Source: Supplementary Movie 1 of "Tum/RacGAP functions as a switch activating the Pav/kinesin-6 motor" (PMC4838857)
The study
Centralspindlin consists of a kinesin-6 motor protein (Pav) and a GTPase-activating protein (Tum/RacGAP). The authors purify the full-length Drosophila proteins from baculovirus-infected sf9 insect cells and test, separately and together, what they do to microtubules in vitro.

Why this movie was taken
It is one of a set of microtubule gliding assays comparing different protein preparations. Here the preparation is the whole complex, Pav and Tum/RacGAP co-expressed. There are no cells in the movie: the protein is adsorbed onto a casein-treated glass coverslip, then fluorescent microtubules and 1 mM ATP are added in buffer with 150 mM KCl. Only the microtubules are fluorescent (shown in green); the motor protein is not visible. The microtubules are polarity-marked: the brighter part is the minus end. Single panel, fluorescence microscopy, 22 frames. The frame interval is not stated, and no clock or scale bar is visible in the frames supplied.

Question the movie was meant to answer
Do microtubules on a surface coated with this complex change position over time, and if so, how and with which end in front?

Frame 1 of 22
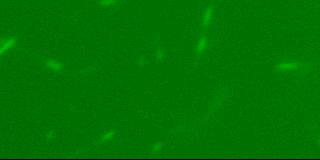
Centralspindlin is being tested here stripped of its cell: surface-bound Pav-Tum/RacGAP complexes, ATP as fuel, and microtubules as the only visible component. In dividing cells, the complex is known to be a heterotetramer of two kinesin-6 subunits and two RacGAP subunits. It gathers where antiparallel microtubules overlap in the central spindle, helps bundle them, and links that site to the Rho signalling that drives cytokinesis.

The gliding assay inverts the motor's normal job. With the motor fixed to glass, each ATP-driven step should push the filament instead of carrying the complex along it. A plus-end-directed motor, as kinesin-6 is expected to be, would drive microtubules with the bright minus end leading and the dim plus-end segment trailing. Binding without productive stepping would leave them still, or only diffusing.

At this starting point, separate microtubules lie near the surface in many orientations, with no shared alignment or bundle. Several show a bright minus-end segment, and in a few a faint plus-end extension is just discernible, so polarity can be read only for some. Their focused segments suggest surface attachment, probably through the complex, since 150 mM KCl weakens nonspecific electrostatic contacts. One frame cannot show whether the motors are moving them.

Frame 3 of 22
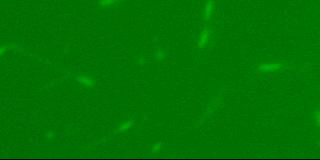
The surface-bound centralspindlin is translocating microtubules: several slide along their own long axes, each advancing over both frame steps. The left-hand filament travels farthest, the lower one and the right-hand one about half as far, and the upper pair much less. They head in different directions while a few short fragments stay put, which argues against flow or stage drift, and steady advance argues against diffusion.

Where polarity can be read, the bright minus end leads and the faint plus-end segment trails, clearest on the left, lower and right-hand filaments. Fixed motors stepping toward the plus end would push filaments this way, so Pav appears active within the complex at 150 mM KCl.

The unequal speeds probably reflect different numbers of engaged, inactive or poorly oriented motors under each filament. The stationary fragments may be held by inactive complexes or stuck to the glass. The blurred central filament changes shape, probably because it is only loosely held.

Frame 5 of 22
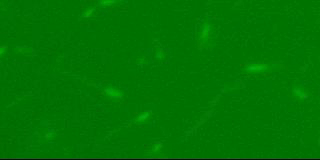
Centralspindlin keeps driving minus-end-leading gliding. The left, lower and right-hand microtubules hold their headings with bright minus ends in front and faint plus-end segments behind, as expected if fixed Pav motors step toward plus ends. The left one is again the fastest of the three, but its advance falls in the second step while the other two lengthen theirs. Speed therefore varies along one filament's path, probably as the engaged motors change, although an uneven frame interval cannot explain opposite trends.

More filaments join in: one enters from the right edge, one of the upper pair leaves the field, and a bright segment emerges beside a stationary one at the top, either sliding past it or broken from it. A dim filament at left also slides lengthwise, but its polarity is unreadable.

The central dim filament stretches over a longer path, with a bend. Two dim filaments may be overlapping there, one sliding out from under the other, or more of a single filament may have been captured at the surface; growth is less likely. The short fragments remain stuck, so stage drift is still excluded.

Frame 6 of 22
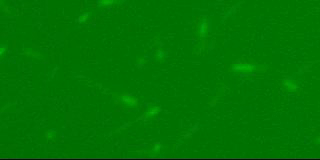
Pav within the surface-bound complex keeps stepping, and the microtubules glide on without reversal. The left, lower and right-hand filaments each advance along their axes, bright minus ends in front and faint plus-end segments trailing, with the left one still fastest. The filament that entered from the right edge covers about as much ground as the lower and right-hand ones, and the upright one near the top advances much less, with a faint segment behind it.

The dim central signal now splits into two pieces with a gap between them: the lower piece has moved on along its axis, while the upper one keeps its place. Two dim filaments, one gliding away from the other, would explain this best, though a single filament that broke or has its middle lifted out of focus remains possible; polarity is unreadable. Another dim filament slides in at the top, heading toward the upright one and against its direction of travel.

The bright segment at the top moves farther from its stationary neighbour, so it is mobile. The left and lower filaments are converging but keep their headings, with no sign yet of crosslinking or alignment. The short fragments remain fixed, probably held by inactive complexes or the glass.

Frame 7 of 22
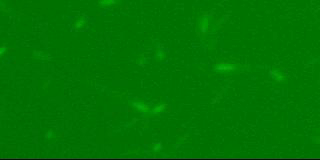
Motors in the complex keep translocating microtubules without reversal, but the ranking of speeds has changed. The right-hand filament now advances farthest, overtaking the left one, which had led until now; the filament that entered from the right edge also outpaces the left one. The lower one moves roughly half as far as the left, and the upright one near the top, the slowest so far, keeps creeping forward at a little less than the lower one's pace. Filaments on the same surface trading rank fits changing numbers of engaged or stalled complexes along each path, rather than a fixed speed per filament.

The right-hand, left and lower filaments still travel bright minus end first, consistent with plus-end-directed stepping by Pav. The right-edge entrant has no clear faint segment, so it adds to the evidence for motion but not polarity.

The left filament's leading end has nearly reached the lower filament, close to its bright rear. They still meet at a wide angle and neither turns, so crosslinking is not evident. The short fragments remain stuck.

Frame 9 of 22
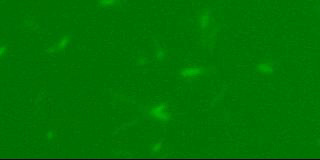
Pav keeps pushing microtubules minus end first, and the left and lower filaments now cross rather than align. The left filament's bright leading segment reaches the lower one's bright rear, slows by roughly a third at first contact, then regains its pace and emerges on the other side, while the faint plus-end segments of both still trail behind. The lower filament stays nearly still throughout; it was already slowing, so obstruction by its neighbour is only one possibility, alongside stalled complexes beneath it. Neither swings parallel, so this brief encounter gives no sign of stable crosslinking; surface-held complexes may be poorly placed to bridge two filaments.

The right-hand filament remains fast. The right-edge entrant slows in the second step and turns its axis toward that filament's heading, probably as motors at its front capture the tip at a new angle. The mobile bright segment near the top keeps gliding away and comes to abut the dim left filament, though contact cannot be told from overlap. The short fragments stay fixed.

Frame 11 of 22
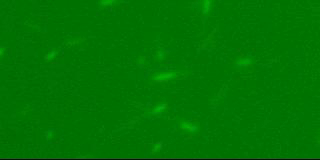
Surface-bound Pav carries the left microtubule clear of the crossing, its bright minus end still in front and its faint plus-end segment trailing back over the lower filament. It covers similar distances in both steps and keeps its heading, so no lasting crosslink has formed. The lower filament does not advance even after its neighbour's bright segment has passed. That favours stalled or inactive complexes beneath it, though the crossing faint segment could still hinder it.

Elsewhere, speeds keep varying: the right-hand filament and the upright one near the top both go faster in the second step, while the right-edge entrant slows and turns further. Opposite trends again point to local motor engagement, not a change in ATP supply, which would affect all filaments alike.

The mobile bright segment at upper left pauses, then jumps forward. The dim filament, first ahead of it, ends up behind, so the two have probably slid past each other without bundling, although the dim one's polarity remains unreadable. The short fragments stay fixed.

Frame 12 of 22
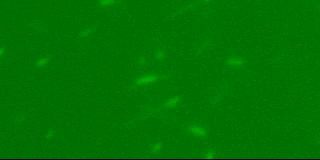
Pav frees a filament that looked stuck: the lower microtubule, almost still since the crossing, now slides forward along its axis, bright minus end leading and faint plus-end segment trailing. I therefore revise my preference for inactive complexes beneath it: the stall was reversible, so a temporarily stalled motor that let go, or relief as its neighbour's bright segment moved off, both fit. The left filament's faint tail still seems to lie near the lower one's rear, yet both keep their headings, so no lasting crosslink holds them.

The right-hand filament again goes farthest, bright end first. The right-edge entrant advances more modestly, its axis now close to that filament's heading. At upper left, the bright segment and the dim filament move apart in opposite directions, confirming independent gliding after they passed.

The upright filament has largely left at the top; a faint oblique streak there may be its plus-end segment or another filament. A bright segment enters at the bottom, while the short fragments stay fixed.

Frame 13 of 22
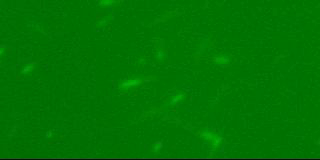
Surface-bound Pav keeps every mobile microtubule moving, and a second encounter begins. The bright segment that entered at the bottom glides up to the left filament's bright leading end as that filament advances too, so the two now form a sharp angle. Overlap cannot yet be told from binding; whether they pass or align will test for crosslinking.

The lower filament advances again, bright minus end first and faint plus-end segment trailing, though more slowly than most. Its release from the stall therefore lasts. The right-hand filament still moves bright end first, and the right-edge entrant covers slightly less ground.

The faint oblique streak near the top slides inward along its axis, opposite to the departed upright filament's exit. It is therefore a separate microtubule, not that filament's tail; it is among the fastest here, but its polarity is unreadable. The dim filament and bright segment at upper left continue apart, while the short fragments stay fixed.

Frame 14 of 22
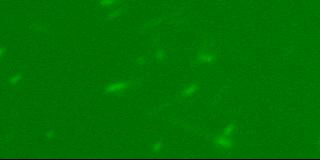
Pav drives the two converging microtubules straight through their encounter. The segment that entered at the bottom slips past the left filament's bright leading end and emerges beyond it, while the left filament advances along its old heading. Neither stalls or swings parallel, so this second crossing again gives no sign of lasting crosslinking. In cells, centralspindlin is known to help bundle antiparallel microtubules; here surface-held complexes are probably poorly placed to bridge filaments, though the entrant's polarity is unreadable.

The left filament still trails its faint plus-end segment. The lower filament, also minus end first, now covers about as much ground as the left one, so its earlier stall has left no lasting impairment. The right-edge entrant keeps pace with the right-hand filament as it overlaps a dim filament in its path; the left, lower and right-hand filaments and the entrant now move at nearly the same speed.

The dim filament and the bright segment at upper left keep separating. The faint streak near the top remains a separate filament and slides on along its axis, more slowly than before; its polarity is unreadable. The short fragments stay fixed.

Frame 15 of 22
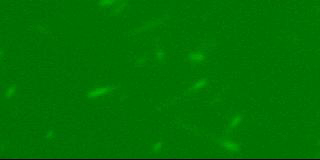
Pav completes the second crossing cleanly. The segment that entered at the bottom has pulled well clear of the left filament's bright leading end, and the two now separate on their original headings with no link holding them. Two crossings without capture strengthen the view that surface-held complexes drive these filaments without stably crosslinking them, though other geometries remain untested.

The right-hand filament regains the lead, travelling nearly twice as far as the right-edge entrant, which had just kept pace with it. The lower filament, once stalled, now outruns the left one, the early leader. Each of these three polarity-readable filaments still moves bright minus end first, with a faint plus-end segment behind.

The bright segment near the left edge glides on while its axis steepens, probably because motors ahead guide its tip onto a new path. The faint streak near the top looks longer and clearer as its front slides on, perhaps also settling closer to the surface; its polarity is unreadable. The short fragments stay fixed.

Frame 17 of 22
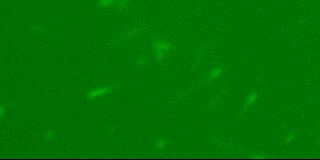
Surface-bound Pav keeps driving minus-end-leading gliding, and one more filament now reveals its polarity. The segment that entered at the bottom, past its crossing with the left filament, trails a faint plus-end segment behind its bright front. Its polarity, unreadable before, fits plus-end-directed stepping.

The left filament again outpaces the lower one, and its bright minus end reaches the bottom edge first, the faint tail following. Another segment glides in from the bottom right. The faint upper streak slides along its axis, mostly in the second step. The right-edge entrant glides up to a fixed fragment and overlaps it; passage or capture is not yet distinguishable.

The right-hand filament stops dead. After one of its longest steps it advances in neither of these two, its faint plus-end segment still extending behind. Its neighbours still have ATP to move, so inactive complexes or a surface defect beneath it probably hold it.

The opposite change comes from the short fragment near the bottom: fixed from the start, it now shifts a short way along its axis. Attachment to this surface can therefore both seize and release.

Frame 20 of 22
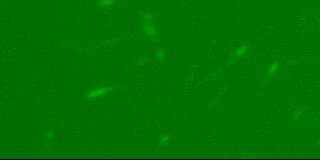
Pav carries the right-edge entrant past the fixed fragment, settling the question of capture. The entrant slows beside it for two steps, then pulls away while the fragment stays put, its axis steepening, probably as motors ahead draw its tip onto a new path. Another bright spot appears ahead of it, of unclear origin.

The lower filament and the one that entered at the bottom glide on side by side, bright minus ends leading and faint plus-end segments behind; the lower one quickens after the first step, the other only in the last. The bottom-right segment barely moves, then speeds up. Filaments elsewhere head in other directions, so flow cannot explain the shared heading. The left filament has exited at the bottom, its tail last.

The faint upper streak briefly shows a brighter leading end and fainter rear, suggesting that it too moves minus end first, before dimming. A dim filament at upper left, long nearly still, starts sliding again and reaches the streak's front. The bottom fragment shifts once more, then halts.

The right-hand filament remains stalled with its plus-end segment still visible, so its arrest is local and lasting: neighbours on the same ATP keep moving.

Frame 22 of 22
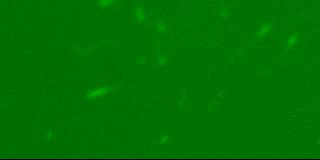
Pav within the surface-held complex is still gliding microtubules at the end of the movie. The lower filament and the one that entered at the bottom advance in both steps, bright minus ends leading and faint plus-end segments behind; the lower one speeds up, the other stays steady. A dim filament nearby slides roughly the opposite way, so flow cannot carry them, though its polarity is unreadable.

The right-edge entrant meets the spot ahead, then continues away from it. The spot seems to have moved the other way, suggesting passage without capture, but its identity across the overlap is uncertain.

The fragment the entrant passed, fixed until now, shifts in the last step while its neighbours stay put. A faint extension lies behind it, so it may be a short minus-end-leading filament whose grip has just been released. The right-hand filament remains stalled. A spot disappears at right and another appears at the top, perhaps detachment and landing.

Overall, the complex moves microtubules directionally, minus end first wherever polarity is clear, consistent with plus-end-directed stepping.

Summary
Centralspindlin is held on the glass, so each ATP-driven Pav step pushes a microtubule instead of carrying the complex along it. From frame 3, several microtubules slide lengthwise in different directions, mostly keeping their headings, while a few short fragments stay put. The left, lower and right-hand filaments lead with bright minus ends and trail faint plus-end segments.

Speeds vary between filaments and along single paths. The lower filament stalls from frame 7 to 11, then resumes by frame 12. The left filament meets it in frames 7-8, is across by frame 10, and meets a second filament in frames 13-15, with no capture. The right-hand filament leads for much of the movie, then stops abruptly at frame 15 and does not move again while others keep gliding. Two fragments that had seemed fixed shift late: one near the bottom in frames 16-18, and the one the right-edge entrant passed, in the last step. The frame interval is unknown, so times are frame numbers only.

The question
Yes: microtubules on the complex-coated surface change position by directional gliding, with the minus end in front wherever polarity is clear. The movie answers this clearly. Frames 1, 6, 12 and 15 show the left, lower and right-hand filaments advancing bright end first; frame 17 adds the one that entered at the bottom. Diverging headings and stationary fragments exclude flow or drift, and sustained advance argues against diffusion. This is consistent with plus-end-directed stepping by Pav. Only about four filaments have clear polarity, speed cannot be calculated, and ATP dependence is untested here. In the companion Pav-alone movie, the polarity-marked filaments stay put throughout; when Pav is preincubated with Tum/RacGAP, at least one glides bright end first. This suggests that Tum/RacGAP enables the gliding, though frame intervals and motor densities cannot be compared.

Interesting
1. Gliding is intermittent. The lower filament stalls and restarts, the right-hand one stops for good, and two fixed fragments begin to move. Inactive or stalled complexes may act as brakes, or the surface may have defects. The pausing is certain, its cause uncertain. Varying motor density and ATP would help.

2. Crossing filaments separate without aligning (frames 7-15), although centralspindlin bundles antiparallel microtubules in vitro [PMC4395295]. Surface attachment may prevent bridging, or the crossing angles, about 50 and 75 degrees, may be unsuitable. Passage is clear, but two encounters between polarity-marked filaments are few. Adding soluble complex, or watching polarity-marked pairs meet nearly antiparallel, would test this.

3. Short filaments turn: the right-edge entrant and the left-edge segment each bend one way, then back the other (frames 8-22 and 11-17). Sparse motors may let the leading tip swing before the next motor captures it. A fixed-handed off-axis step, known for MKLP1 as rotation about the microtubule's own axis [PMC7876049], would not readily produce turns in both senses. The turning is clear, the mechanism a guess. Measuring turning against motor density and filament length would test it.

4. The comparison with Pav alone runs opposite to the C. elegans motor, whose gliding is slowed, not enabled, by its RacGAP partner [PMC4395295]. Species, construct or surface attachment could explain the difference; matched assays with both proteins, full-length and truncated, would tell.

